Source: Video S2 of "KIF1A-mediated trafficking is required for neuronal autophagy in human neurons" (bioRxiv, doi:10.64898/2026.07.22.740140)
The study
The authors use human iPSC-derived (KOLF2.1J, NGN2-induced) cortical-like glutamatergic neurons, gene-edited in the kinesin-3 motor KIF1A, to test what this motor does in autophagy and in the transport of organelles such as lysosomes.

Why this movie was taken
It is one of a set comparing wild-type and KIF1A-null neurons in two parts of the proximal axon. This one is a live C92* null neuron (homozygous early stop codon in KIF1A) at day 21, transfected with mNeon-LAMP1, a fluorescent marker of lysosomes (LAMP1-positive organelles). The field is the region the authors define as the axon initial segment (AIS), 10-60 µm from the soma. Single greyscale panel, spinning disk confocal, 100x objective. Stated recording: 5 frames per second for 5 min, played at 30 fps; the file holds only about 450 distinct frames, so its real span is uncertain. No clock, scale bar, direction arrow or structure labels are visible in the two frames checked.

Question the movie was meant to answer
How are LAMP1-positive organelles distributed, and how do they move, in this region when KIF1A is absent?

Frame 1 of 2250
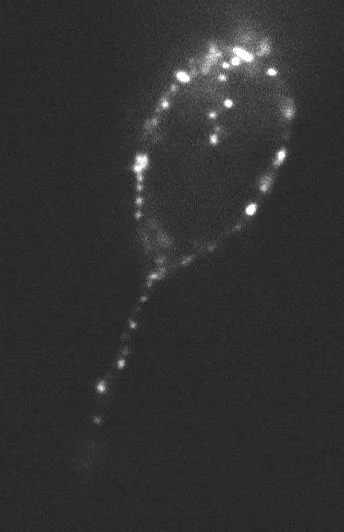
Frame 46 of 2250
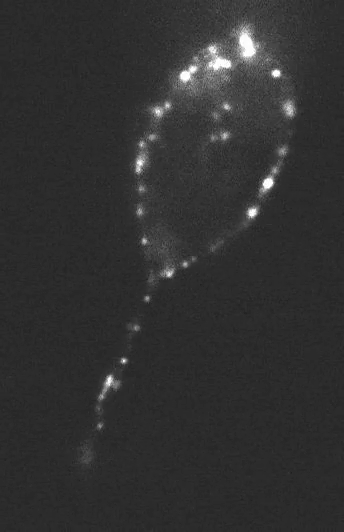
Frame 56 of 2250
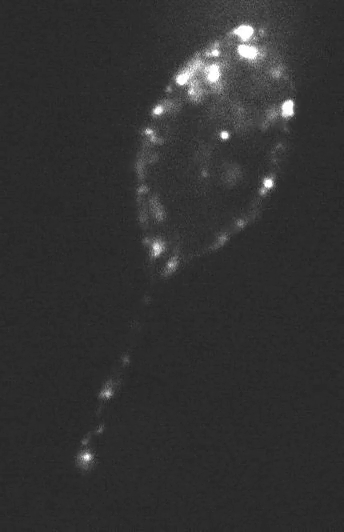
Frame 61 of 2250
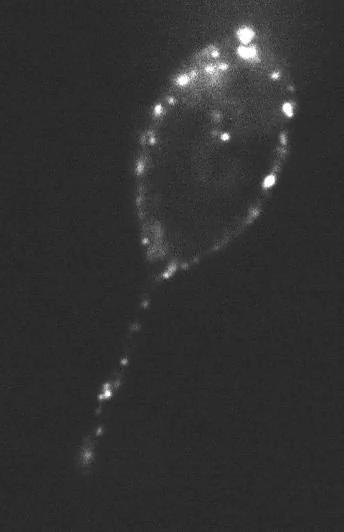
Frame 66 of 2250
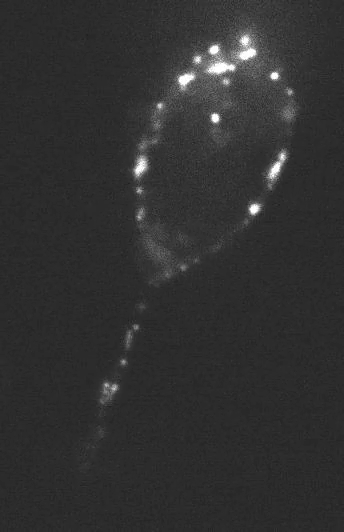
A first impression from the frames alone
A fixed parking site in the proximal neurite is repeatedly occupied. A small LAMP1 organelle sits at nearly the same place just outside the exit in most in-focus panels sampled, including 1, 46, 61, 86, 129, 193, 450, 514, 834, 963, 1027, 1155, 1348, 1540 and 1861. The site looks unoccupied or shifted around 257-385, soon after the large body passed through, and is then filled again. A second, more distal site holds the small group from frame 1 to about 193. Repeated use of a fixed place suggests a local structure, such as an actin patch, a microtubule end, an ER contact or a slight swelling, rather than cargo losing its motors at random. The recurrence is seen. Whether the occupant is one long-lived organelle or several in turn is not resolved.

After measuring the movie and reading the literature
Lysosome 'parking site' is no better than chance
In one neuron lacking the motor KIF1A, a spot just outside the cell body held a lysosome for about 60% of the movie, but only three to five slowly drifting organelles made those stays, another stretch of the same neurite was visited by just as many, and random placement gives as much clustering.

The tests that would show a fixed structure cannot be run here (no actin, microtubule, ER or membrane marker), and the tests that can be run came out against a special site. All statements concern one KIF1A-null cell.

The first reader saw a small lysosome at nearly the same place outside the soma and suggested a local structure. The spot is there: 15 of 15 named panels have a LAMP1 organelle in a band of about 0.8 µm, roughly 3 µm from the neck (scale estimated from Fig S2B), and the place is occupied about 60% of the time, the most of any.

A kymograph from every decoded frame changes what the stills imply. The first occupant drifts away by frames 201-225, before the large body leaves the neck at about 233. Panels 450 and 514 show one organelle entering and sliding back. Another then wanders there from 737 to at least 1569 and supplies nearly half of all occupancy; one or two more follow. So there are five tracks, three to five organelles, and none is held at a point.

Nor is the place clearly special. Shuffling whole tracks along the neurite gives as many distinct organelles at one place in 6 of 6 variants (p 0.84-1.00) and as high a peak occupancy in 6 of 6 (p 0.09-0.44); positions 59-67 are visited as often in several variants. An earlier shuffle was too lenient to chance and is set aside.

Some measurements point the other way. The position exceeds its own single-place null, but was chosen after looking. Five of eight split-window comparisons reach p<=0.05, though near windows share long-lived organelles; first against last does not (p 0.21-0.23), with power of only 0.42. Shuffles also ignore mutual exclusion between organelles. A weak site therefore remains possible.

The WT AIS movie (1 cell) also has a place used by two or three organelles, again near chance; the distal movies were not tracked. Common drift explains little of the wandering. Bleaching and two focus losses limit the data.

Fig S2B plots these near-vertical tracks from this movie and the text read does not comment on pause sites. The nearest paper opened, PMC7873188, demands at least five pauses and ten traverses per site; this movie offers three to five stays. Lysosome stalling at actin patches is established elsewhere (PMC6669925).

Conclusion: recurrent occupancy is seen; a fixed structure is not supported. Long pauses of a few organelles suffice.

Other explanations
1) Local structure (actin patch, microtubule end, ER contact, swelling). The needed tests, co-imaging of actin, EB, ER or membrane and actin depolymerisation, cannot be run on this single-channel movie. For: most occupied place, close-window similarity. Against: not above shuffled tracks, wandering occupants. About 20%; low power, not excluded.
2) Crowding by the large body at S 40-70. For: the long stay begins just proximal to it. Against: it continues ~600 frames after the body leaves at ~970. About 7% as sole cause.
3) Drift, focus or stills-sampling artefact. 2 of 15 named panels do show an organelle in transit, but stays survive drift correction. About 3% as sole cause.
A KIF1A-specific effect cannot be judged: 1 null and 1 WT cell.

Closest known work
Nearest: PMC7873188 (passages read), synaptic vesicle precursors in C. elegans axons pausing repeatedly at the same kymograph positions, taken as microtubule ends; it requires at least 5 pauses and 10 traverses per site. Same idea; different cargo and cell, and here only 3-5 stays and traverses were not counted.
PMC6669925 (passages read): LAMP1 lysosomes stall at actin patches, tested against shifted masks and latrunculin; dendrites, with an actin marker.
PMC5581344 (passages read): forced myosin-V recruitment immobilises cargo at actin-rich AIS hotspots; not native lysosomes.
PMC8302662 (passages read): pre-axonal ER-lysosome contacts and a stationary proximal-axon LAMP1 pool; no single site.
PMC13734103 (passages read): KIF1A loss and AIS gating of lysosomes, including human i3Neurons; no parking site in passages read.
What is left as new: nothing established; only the untested possibility of such a site for LAMP1 organelles in a KIF1A-null proximal neurite.

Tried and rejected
Shuffle of summed occupancy: too lenient to chance because overlapping tracks add; replaced by union and distinct-organelle counts. Split-window occupancy: 5 of 8 comparisons p<=0.05, but confounded by long-lived organelles; first vs last not significant, power 0.42. Common neurite motion as cause of wandering: median pair correlation 0.0, though the upper quartile is 0.42. Large body clearing the site: timing is the wrong way round. Null-specific behaviour: WT has a comparable re-used position. Failed scripts: checks, redone in 14 and 27. Early WT frames are heavily compressed and were left out of its tracking. Distal movies not tracked.

